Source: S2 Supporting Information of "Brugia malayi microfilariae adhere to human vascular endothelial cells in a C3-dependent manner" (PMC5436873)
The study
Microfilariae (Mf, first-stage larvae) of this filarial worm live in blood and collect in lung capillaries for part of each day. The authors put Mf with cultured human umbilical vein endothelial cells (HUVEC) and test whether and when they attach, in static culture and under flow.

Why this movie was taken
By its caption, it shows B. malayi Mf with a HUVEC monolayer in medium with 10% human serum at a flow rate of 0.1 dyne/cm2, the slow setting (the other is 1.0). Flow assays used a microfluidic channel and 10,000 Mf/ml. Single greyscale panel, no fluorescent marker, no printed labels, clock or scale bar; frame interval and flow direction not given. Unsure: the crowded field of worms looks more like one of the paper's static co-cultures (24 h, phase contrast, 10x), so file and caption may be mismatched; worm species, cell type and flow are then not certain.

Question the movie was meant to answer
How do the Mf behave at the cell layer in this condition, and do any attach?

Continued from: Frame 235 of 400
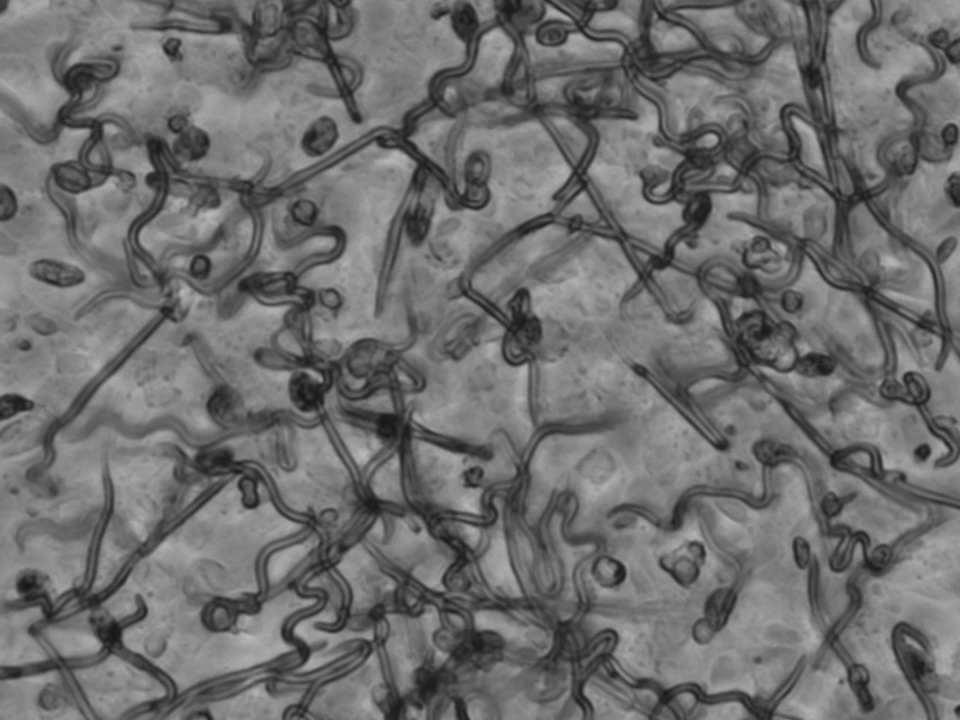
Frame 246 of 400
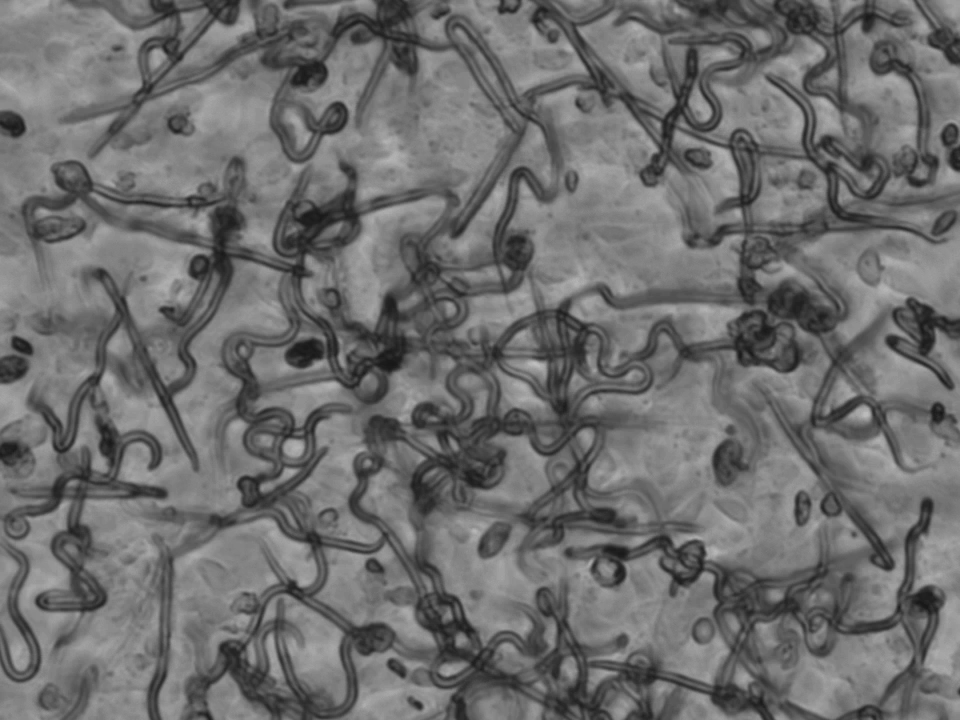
The granular cell that held several larvae has now shed them all, and it creeps downstream no faster than before. Its worms were therefore not what kept it slow; it probably sits in slower fluid near the monolayer or rolls along it. By contrast, a slender loose cell and a dense knot of larvae travel several times faster, probably because they ride higher in the flow or convection. The knot keeps its interlaced bodies while moving, again showing worm-to-worm holding without anchorage.

The other granular cell, the one joined to a larva's end, still drifts with worms looped about it, but I cannot show that the original end contact persists; wrapping now explains it as well as adhesion.

The lobed clump and several rounded cells stay put. By the end larvae bend outward from the clump, and others touch the bowl-shaped and dumbbell-shaped fixed cells. These are new contacts, so they show possible snagging, not lasting attachment to endothelium.

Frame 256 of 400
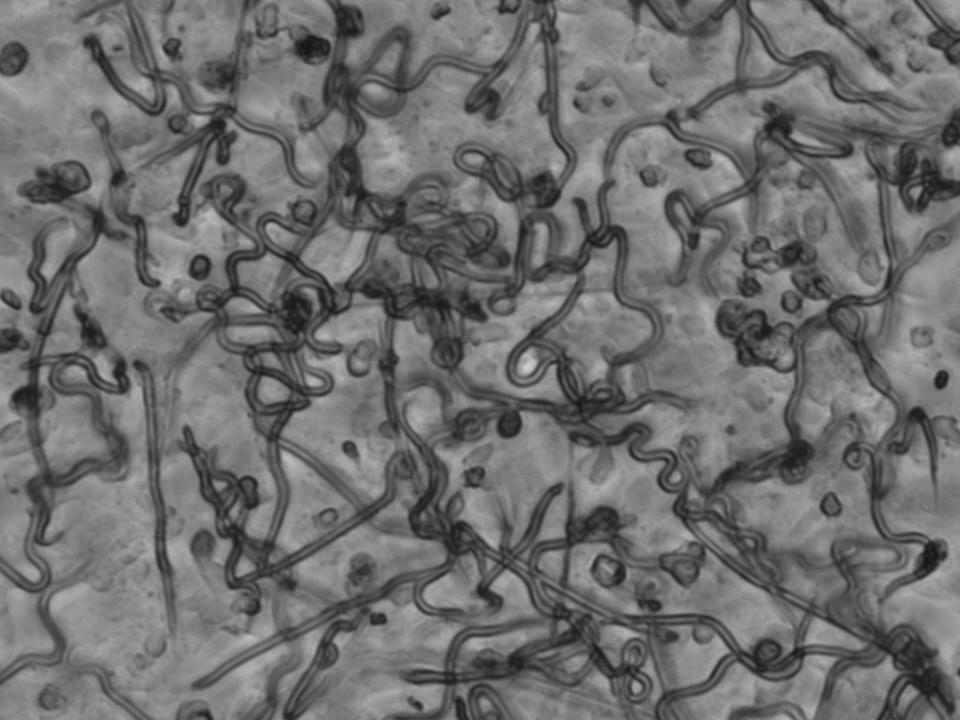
The medium still carries larvae and loose cells downstream, and contact with fixed cells still does not hold the worms. One larva can now be followed on its own: nearly straight and largely free of its neighbours, it glides lengthwise about a quarter of the field's height. It slightly outpaces two small loose cells on the same heading, so it is probably drifting rather than anchored, though its own wriggling could add to this.

The new contacts from the last note mostly fail. The lobed clump is nearly bare again, while a kidney-shaped loose cell drifts up against it. The bowl-shaped cell and a fixed neighbour are also cleared. The dumbbell-shaped cell loses its larva, then gains another contact, suggesting repeated snagging.

A slow granular cell becomes wrapped in larval coils without changing pace. The wrap neither tows nor brakes it noticeably, again pointing to slower fluid or rolling near the monolayer. No lasting endothelial attachment is evident.

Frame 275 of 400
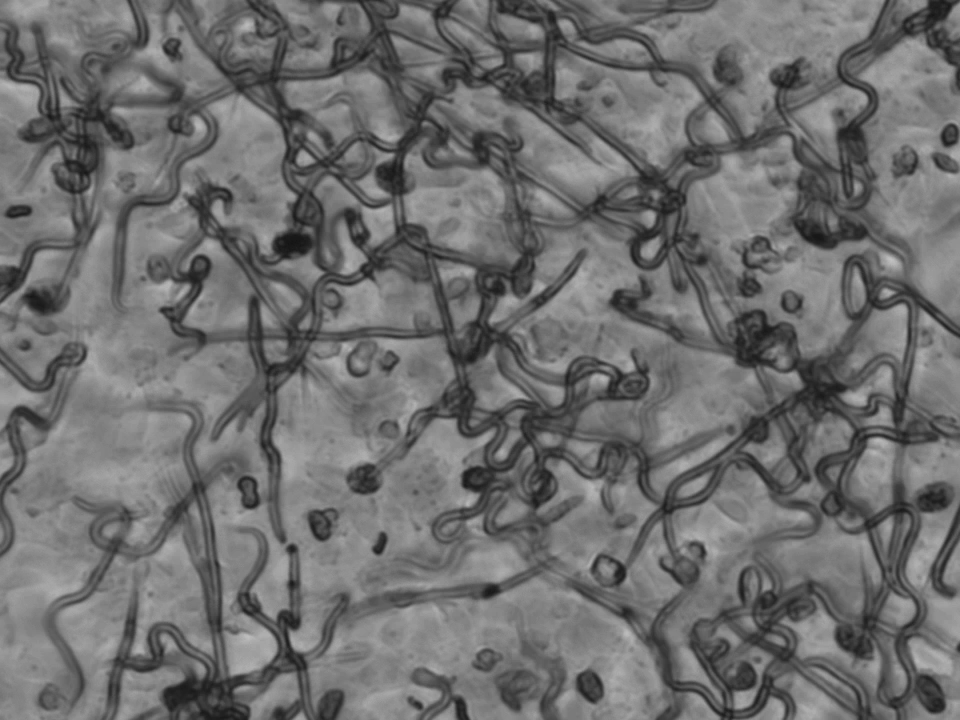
The larvae release a loose cell without changing how slowly it moves, so worm contact was probably not what held it back. The dark granular cell wrapped in coils sheds them over the interval, yet creeps downstream only about a tenth of the field's height, no faster once bare. That weighs against firm adhesion to this cell and again fits slower fluid or rolling near the monolayer. By contrast, the nearly straight larva gliding alone covers about a fifth of the field's height in the first half and starts to bend as it goes, so it is carried along rather than anchored.

The dense central tangle opens into longer, crossing bodies as its larvae straighten, showing that knots come undone quickly. Another knot drifts up beside the lobed clump, while worms cross the clump, largely clear it, then touch it again. The dumbbell-shaped cell loses its larva but stays put, as do the bowl-shaped and several rounded cells. No larva shows lasting attachment to endothelium.

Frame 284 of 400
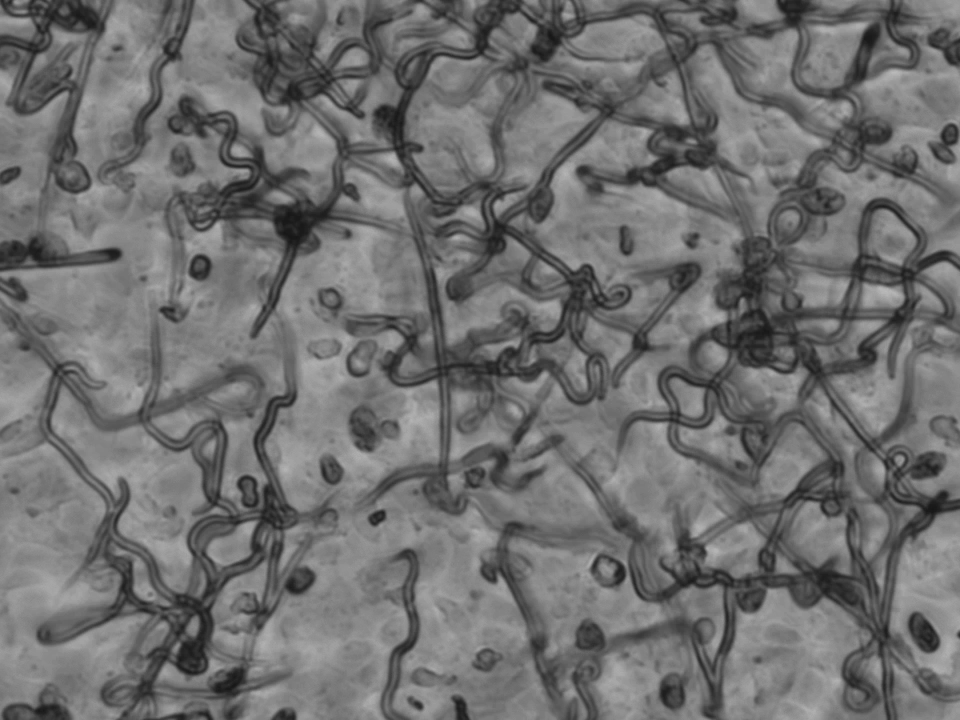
The medium keeps carrying the larvae and loose cells one way, and the larvae gather on objects without visibly steering them. A dark granular cell starts almost bare and ends as a hub with several larvae radiating from it, yet it creeps only slightly downstream throughout. It was already slow before they came, so it is probably rolling or weakly held at the monolayer, a snag point that worms come and go from.

A teardrop-shaped loose cell stays against one larva's flank for much of the interval while that body shifts, and both move downstream. This fits adhesion, though shared drift or the surrounding tangle could also keep them together. A rod-shaped cell free of worms travels farther.

Larvae coil densely over the lobed clump again, and another touches and clears the bowl-shaped cell. One larva straightens, its upstream end almost still late on as the central tangle drifts; extension could offset the drift, so attachment remains unproven.

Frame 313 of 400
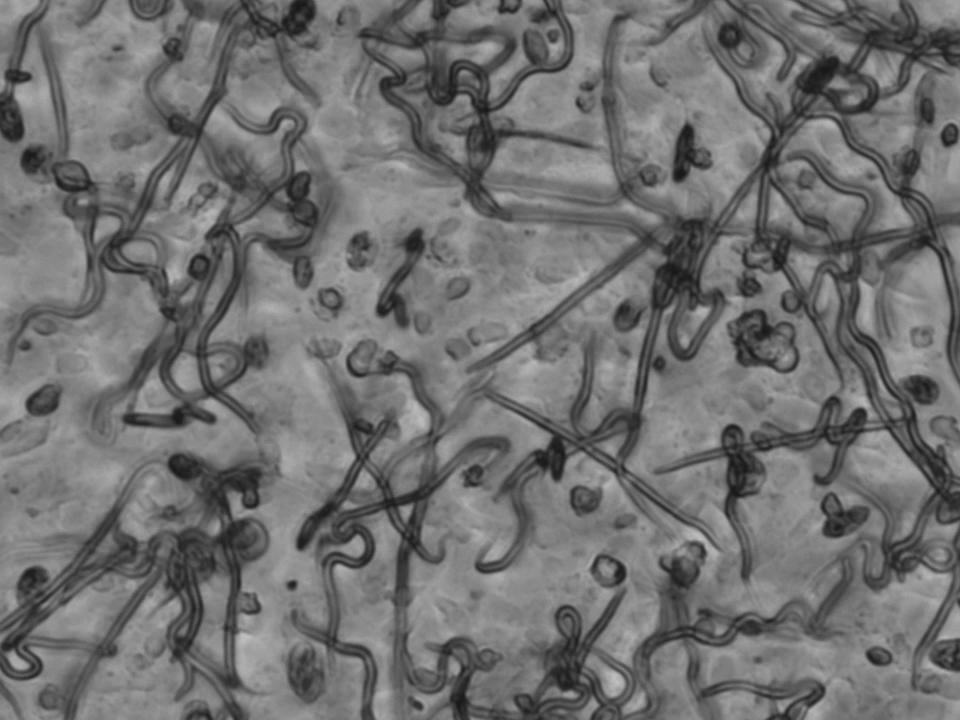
The medium now carries off the granular cell that had been creeping under its larvae. The cell sheds most of its hub early in the interval, trails one worm briefly, then travels steadily for a total of just over a quarter of the field's height. This revises my last note: the slowness was not a lasting property of that cell. It may have been released from the worms or a weak hold on the monolayer, or lifted into faster fluid. The earlier granular cell did not speed up when bared, so worm drag is not a general rule.

The lobed clump loses its dense coils, is crossed by larvae from a passing star-shaped tangle, and ends bare again without moving. That tangle drifts on beside it, joined to another by long, nearly straight larvae, which suggests that bodies caught in two knots can be pulled taut. A larva's end now lies against a fixed rounded cell, but an earlier worm there soon left, so lasting attachment remains unproven.

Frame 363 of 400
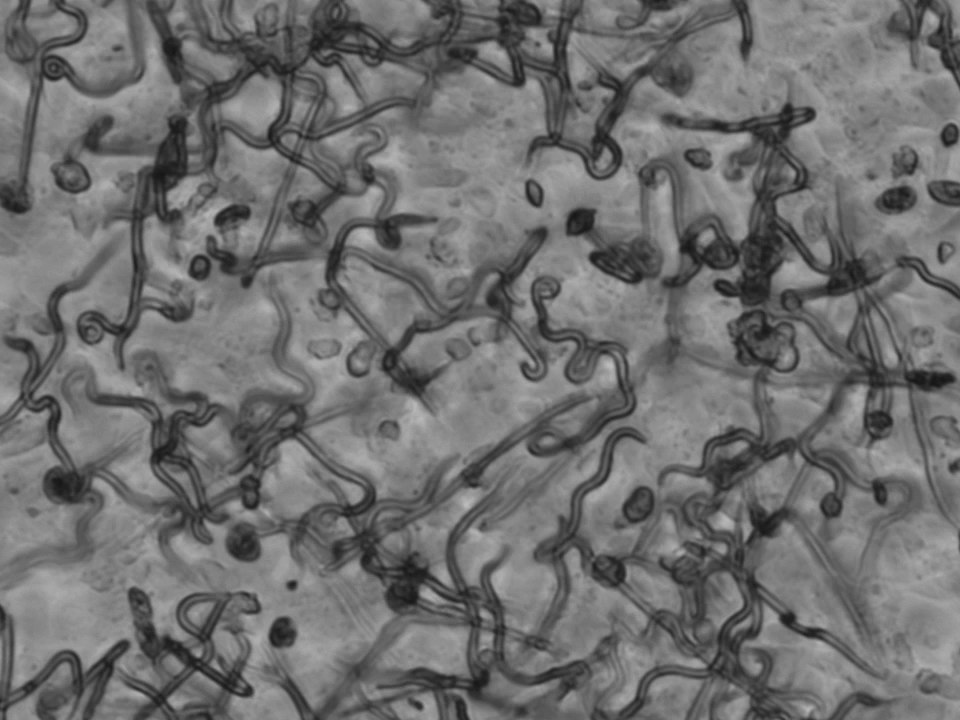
The medium still carries cells and larvae one way, and the fixed layer still fails to hold the worms. The end contact on a rounded cell in my last note does not last: a knot soon covers that cell, then leaves it bare in the same place for much of the interval. A larva's end touches it again late on, which is a new contact. The dumbbell-shaped cell likewise sheds its tangle, stays bare, then is touched again. A tangle drifts onto the lobed clump, packs over it and passes downstream without displacing it, fitting transient snagging better than strong adhesion.

One round granular cell travels about a quarter of the field's height, briefly crossed by a larva and bare before and after, so the medium carries it without lasting worm contact. Several larvae briefly lie straight and parallel behind a hub, perhaps pulled taut between moving tangles. Vigorous bending continues elsewhere, so the larvae keep their muscle power while tangles repeatedly reorganise.

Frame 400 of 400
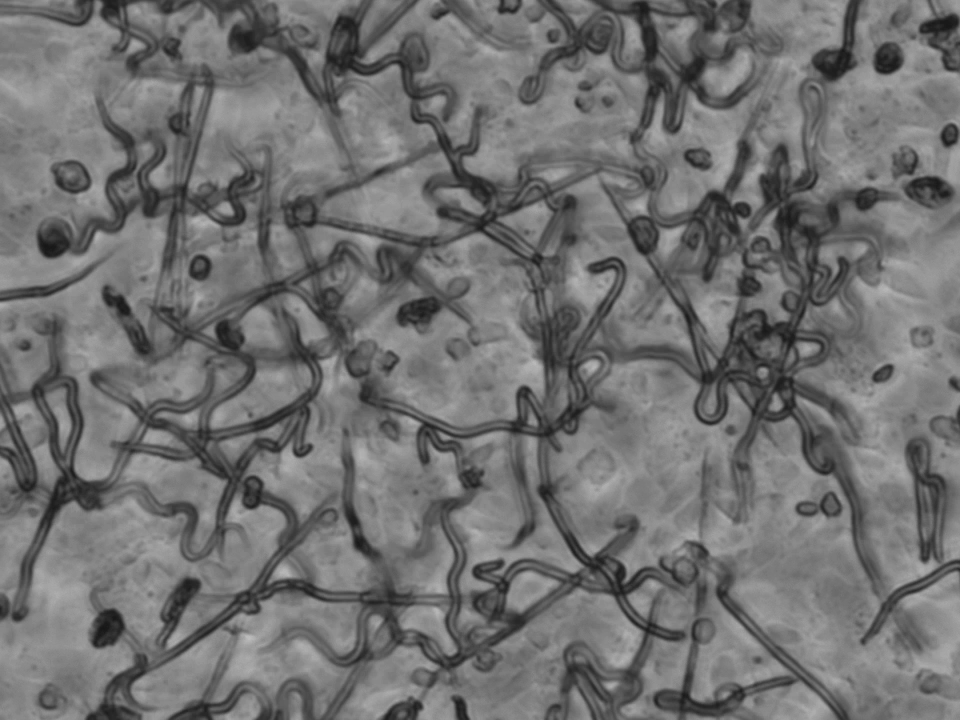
The larvae end the movie as they have behaved throughout: alive, knotted to one another, carried one way, and held only briefly by anything fixed. A knot clears the bowl-shaped cell early, leaving it in place. One larva's end then touches that cell but is gone soon after. Another tangle reaches the lobed clump from upstream and packs over it until loops surround it at the end, the same passing pattern as before; the recording stops too soon to tell whether these loops hold.

Two loose granular cells each travel over a quarter of the field's height at similar, fairly steady paces, about half that of the larvae. Worms touch both at times without clearly slowing them, so the medium sets their pace, most likely by slow perfusion since its heading and speed have barely changed.

Across the movie, drift and worm-to-worm entanglement dominate. Larvae occasionally hold on by one end, once for about twenty frames on the cell layer, so brief attachment does occur or is closely mimicked by snagging. No larva is shown attached for longer, though crowding could hide a few; the movie cannot say whether serum matters.

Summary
Brugia-like microfilariae, threadlike larvae that bend by contracting body-wall muscle, are carried over a flat cell layer, probably endothelium, among loose and fixed cells. They bend vigorously from frame 1 to frame 400, so they do not visibly weaken; one stiff, straight larva (frames 1–62) is the exception. Everything unattached moves one way from the first frames, the larvae at about a sixtieth of the field's height per frame with little change throughout. Most larvae are therefore replaced about every sixty frames, and knots both drift through and reorganise. Loose cells move at about a sixth of the larvae's speed to somewhat above it, typically half, probably because they sit at different heights or roll near the layer. The lobed clump and several rounded cells never move as larvae cover and leave them (frames 164, 228, 275), and loops surround the clump again at frame 400. The larvae hold one another, and sometimes loose cells, more visibly than they hold the fixed layer, but a few brief holds do occur.

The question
Partly answered. Most larvae thrash, entangle and drift past, and most touches on fixed cells are brief: a tip at frame 228 is gone by 235, and an end contact at 313 fails by 363. The best attachment is a larva whose upstream end stays at one spot on the layer from about frames 123 to 144 while its body swings and the others travel a third of the field's height. Another larva keeps an end at a fixed rounded cell for about eight frames (77–84), and the stiff larva is held beside the clump until about frame 45. I saw no longer attachment, but crowding could hide some, and snagging could mimic these. The steady one-way motion supports flow. The paper's two high-flow movies share its greyscale format and heading, with larvae moving roughly six times farther per frame, whereas its static movies look quite different. That fits the slow setting, but unknown frame intervals leave 0.1 dyne/cm2 unproven. Without a serum-free comparison the movie cannot show whether serum matters.

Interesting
1. One end of a larva can resist the stream for about twenty frames while the rest bends (frames 123–144). I am confident that the end stayed put, less so that it adhered rather than snagged. Image close to the layer at higher magnification, and compare dwell times with immobilised larvae and with cell-free channels.

2. Larvae repeatedly form hubs around dark granular cells (frames 235, 284). These may be leukocytes sticking to serum-coated sheaths, or cells merely trapped; peritoneal carry-over is possible, since a related study harvested larvae by gerbil peritoneal lavage (PMC3510151). They are about three to four larval widths across, so macrophages or detached endothelial cells fit better than small blood leukocytes. Hubs are clear; adhesion is uncertain. Stain for species-matched CD45 and an endothelial marker, and compare C3-depleted serum.

3. Larval knots travel intact, and nearly straight larvae sometimes span two knots (frames 313, 363). Entanglement could make larvae lodge as a group in narrow vessels, though culture density may exaggerate it. Vary larval density and use capillary-width channels.

4. Larvae repeatedly crowd the fixed clump, which may be weakly adhesive or simply an obstacle. A large loose cell also stalls there (frames 12–27), so an obstacle may be enough. Compare dwell times on the clump, inert beads of similar size and bare monolayer.

